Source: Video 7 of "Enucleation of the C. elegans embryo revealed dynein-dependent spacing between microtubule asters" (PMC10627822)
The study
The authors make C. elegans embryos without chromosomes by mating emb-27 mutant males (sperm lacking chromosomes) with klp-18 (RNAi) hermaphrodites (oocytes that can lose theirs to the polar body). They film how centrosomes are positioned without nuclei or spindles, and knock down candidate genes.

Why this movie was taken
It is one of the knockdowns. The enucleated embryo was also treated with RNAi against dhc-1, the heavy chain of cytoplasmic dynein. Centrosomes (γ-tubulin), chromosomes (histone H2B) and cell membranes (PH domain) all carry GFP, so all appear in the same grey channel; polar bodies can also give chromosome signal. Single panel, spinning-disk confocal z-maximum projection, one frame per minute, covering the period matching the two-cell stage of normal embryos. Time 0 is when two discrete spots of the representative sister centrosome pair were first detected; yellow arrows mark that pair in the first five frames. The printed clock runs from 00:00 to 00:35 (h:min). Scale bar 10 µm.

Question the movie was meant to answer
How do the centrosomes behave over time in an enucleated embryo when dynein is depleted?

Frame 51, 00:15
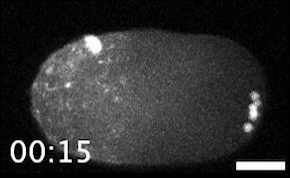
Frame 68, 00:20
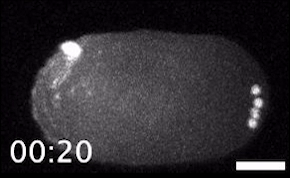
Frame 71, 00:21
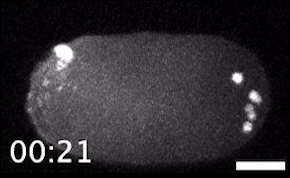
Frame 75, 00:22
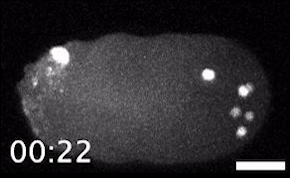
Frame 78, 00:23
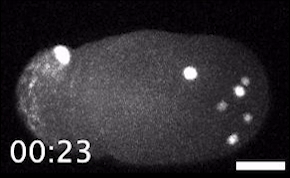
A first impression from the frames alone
A surface landmark slides anteriorly while centrosomes crowd the posterior cortex, and reverses as they leave. Seen: the polar body moves roughly 8 µm anteriorly between 00:13 and 00:22, the PH patch zone shrinks toward the anterior, and the anterior end had been drawing back until about 00:20. The slide stops and reverses at about 00:22-00:23, just after centrosomes begin leaving the posterior cortex (00:21). The posterior outline barely moves, so the whole embryo is not shifting. Known: in zygotes, centrosomes near the posterior cortex lower contractility there and drive anterior cortical flow, with an opposite flow in the central cytoplasm. Inference: this may be a repeat of that flow, driven by the surplus centrosomes. The return flow toward the pole could help press the asters against the cortex, so failed centring would partly be a flow effect rather than only missing dynein pulling. The notes describe the slide but do not link it to centrosome retention and release.

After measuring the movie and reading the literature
Polar body slides forward, then snaps back
In two of two worm embryos whose centrosomes stay stuck at the back, the polar body slides along the surface to the front and then turns back at nearly the same minute as the centrosomes leave and the cell starts to furrow; which of these, if any, causes the others is untested.

What could not be tested comes first. No movie here marks myosin, myosin could not be removed from enucleated embryos, and central flow is unmeasurable in this one. The one available test of cause, the order of events, is split between two embryos.

The slide itself is real. In Video 7 the polar body, a cell remnant on the surface, moves 7.8 µm anteriorly between 13 and 22 min, speeding up from about 0.5 to 1.7 µm/min, then turns back. The posterior edge is steady until 19 min. Nearby PH texture moves the same way in 6 of 6 one-minute steps that beat chance matching, while texture nearer the tip barely moves. Part of the last two minutes is the anterior end bulging. Video 8 (gpr-1/2; dyrb-1), also with centrosomes held at the pole, repeats the slide and return, making 2 of 2.

The reader proposed that posterior centrosomes drive the slide and that their leaving ends it. In Video 7 departure comes one frame before the turn; in Video 8 the turn comes one frame before departure. At one-minute sampling these are simultaneous. In both embryos the polar body also moves posteriorly for several minutes while centrosomes already sit at the pole, so presence alone is not enough; centrosomes are still small then, so a cue from mature ones remains possible. In both, the slide accompanies shortening of the embryo and the turn accompanies lengthening and furrowing. I therefore favour a flow timed by the cell cycle, at about 50%, against 30% for the reader's version. PH zone retreats in Videos 4 and 9 do not decide between them, because furrow regression confuses them.

The idea that return flow pins asters to the pole is opposed, not excluded, by the authors' own test. With myosin also knocked down, the pair in Video 10 stays at the posterior edge, and spacing stays near 3.9 µm in 5 embryos. Those embryos are nucleated and one-cell, and a furrow still forms in the filmed one.

Similar flows are known: the nearest paper opened (PMC9799973) describes anterior flow in polarization and cytokinesis, with contractility reduced near centrosomes. The source paper covers the later myosin-dependent centrosome movement; its plots for this condition show sister distance only, and its model has no flow. What remains is a second-cycle example in two enucleated embryos. Imaging myosin and polar body at 10-s intervals across many embryos would settle the order.

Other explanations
1. Reader's link: flow driven by the posterior centrosomes and ending as they leave. About 30%. For: slide overlaps retention in 2 of 2 embryos; V7 has the expected order; in zygotes centrosome-near cortex loses ECT-2, more so in dhc-1(RNAi) with posterior centrosomes (PMC9799973). A version needing mature centrosomes also fits the early posterior motion. Against: order reversed by a frame in V8; centrosome presence alone did not give anterior motion in 2 of 2.
2. Return flow presses asters to the pole, so failed centring is partly a flow effect. About 7%. Against: in the one dhc-1; nmy-2 embryo filmed (V10 right) the pair stays together near the posterior edge to 30 min; in the paper spacing is 3.9 µm (n = 5) versus 14.9 (n = 6) 5 min after NEBD. These measure spacing in nucleated one-cell embryos, and a furrow still forms in V10 right, so flow may not be fully blocked. Central flow in V7: not measurable.
3. Drift or shape change alone. About 8%. Against: posterior edge steady and nearby texture moves. For: anterior bulging gives up to about 2.7 µm of the last two minutes.
4. Polar body moving on its own. About 5%. Against: matching texture motion, 6 of 6 steps. For: it later appears inside the cell outline in projection, and in V8 wanders far posteriorly, so it is an imperfect tracer.

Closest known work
PMC9799973 (opened, passages), the nearest: anterior myosin-dependent cortical flows in polarization and cytokinesis, partial rounding between them, ECT-2 loss near centrosomes repeated in later cycles, stronger asymmetry in dhc-1(RNAi). Left as new: the slide and return in the second cycle of undivided enucleated embryos (2 of 2).
PMC7401816 (opened, passages): dynein-dependent myosin removal makes cortical flow bidirectional in cytokinesis; normal one-cell embryos, whereas dynein is knocked down here.
PMC10627822 (source, opened in part): late myosin-dependent centrosome movement; not the earlier slide.
PMC5838244 (opened, passages): aster migration forces in zygotes; only cites the flow work.
PMC6679585 (abstract only): anterior PIP2 patches are filopodia, a likely identity for the PH texture.
De Simone et al. 2016: not opened.

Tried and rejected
My own earlier claim that V8 shows reversal well before release (from 17-18 min) is withdrawn: after correcting for the moving anterior tip, the turn is at 18-19 and the lead is one frame.
Half-maximum PH boundary in V7 is uninformative, staying near 165 px because of background shading. It gives 180 to 116 px in V9 (5-8 min) and 199 to about 128 px in V4 (8-13 min), but these retreats coincide with furrow regression; V9 keeps its visible centrosomes in the posterior half, and the V9 retreat comes before or early in shortening. They are not used as evidence on cause.
FFT-based motion gave unreliable values in cytoplasm and replaced; no cytoplasmic return flow could be measured. First edge detection was caught by clock text. V2 edge values jump between objects and were not used. No speed-distance correlation is given: one slow cycle per embryo.

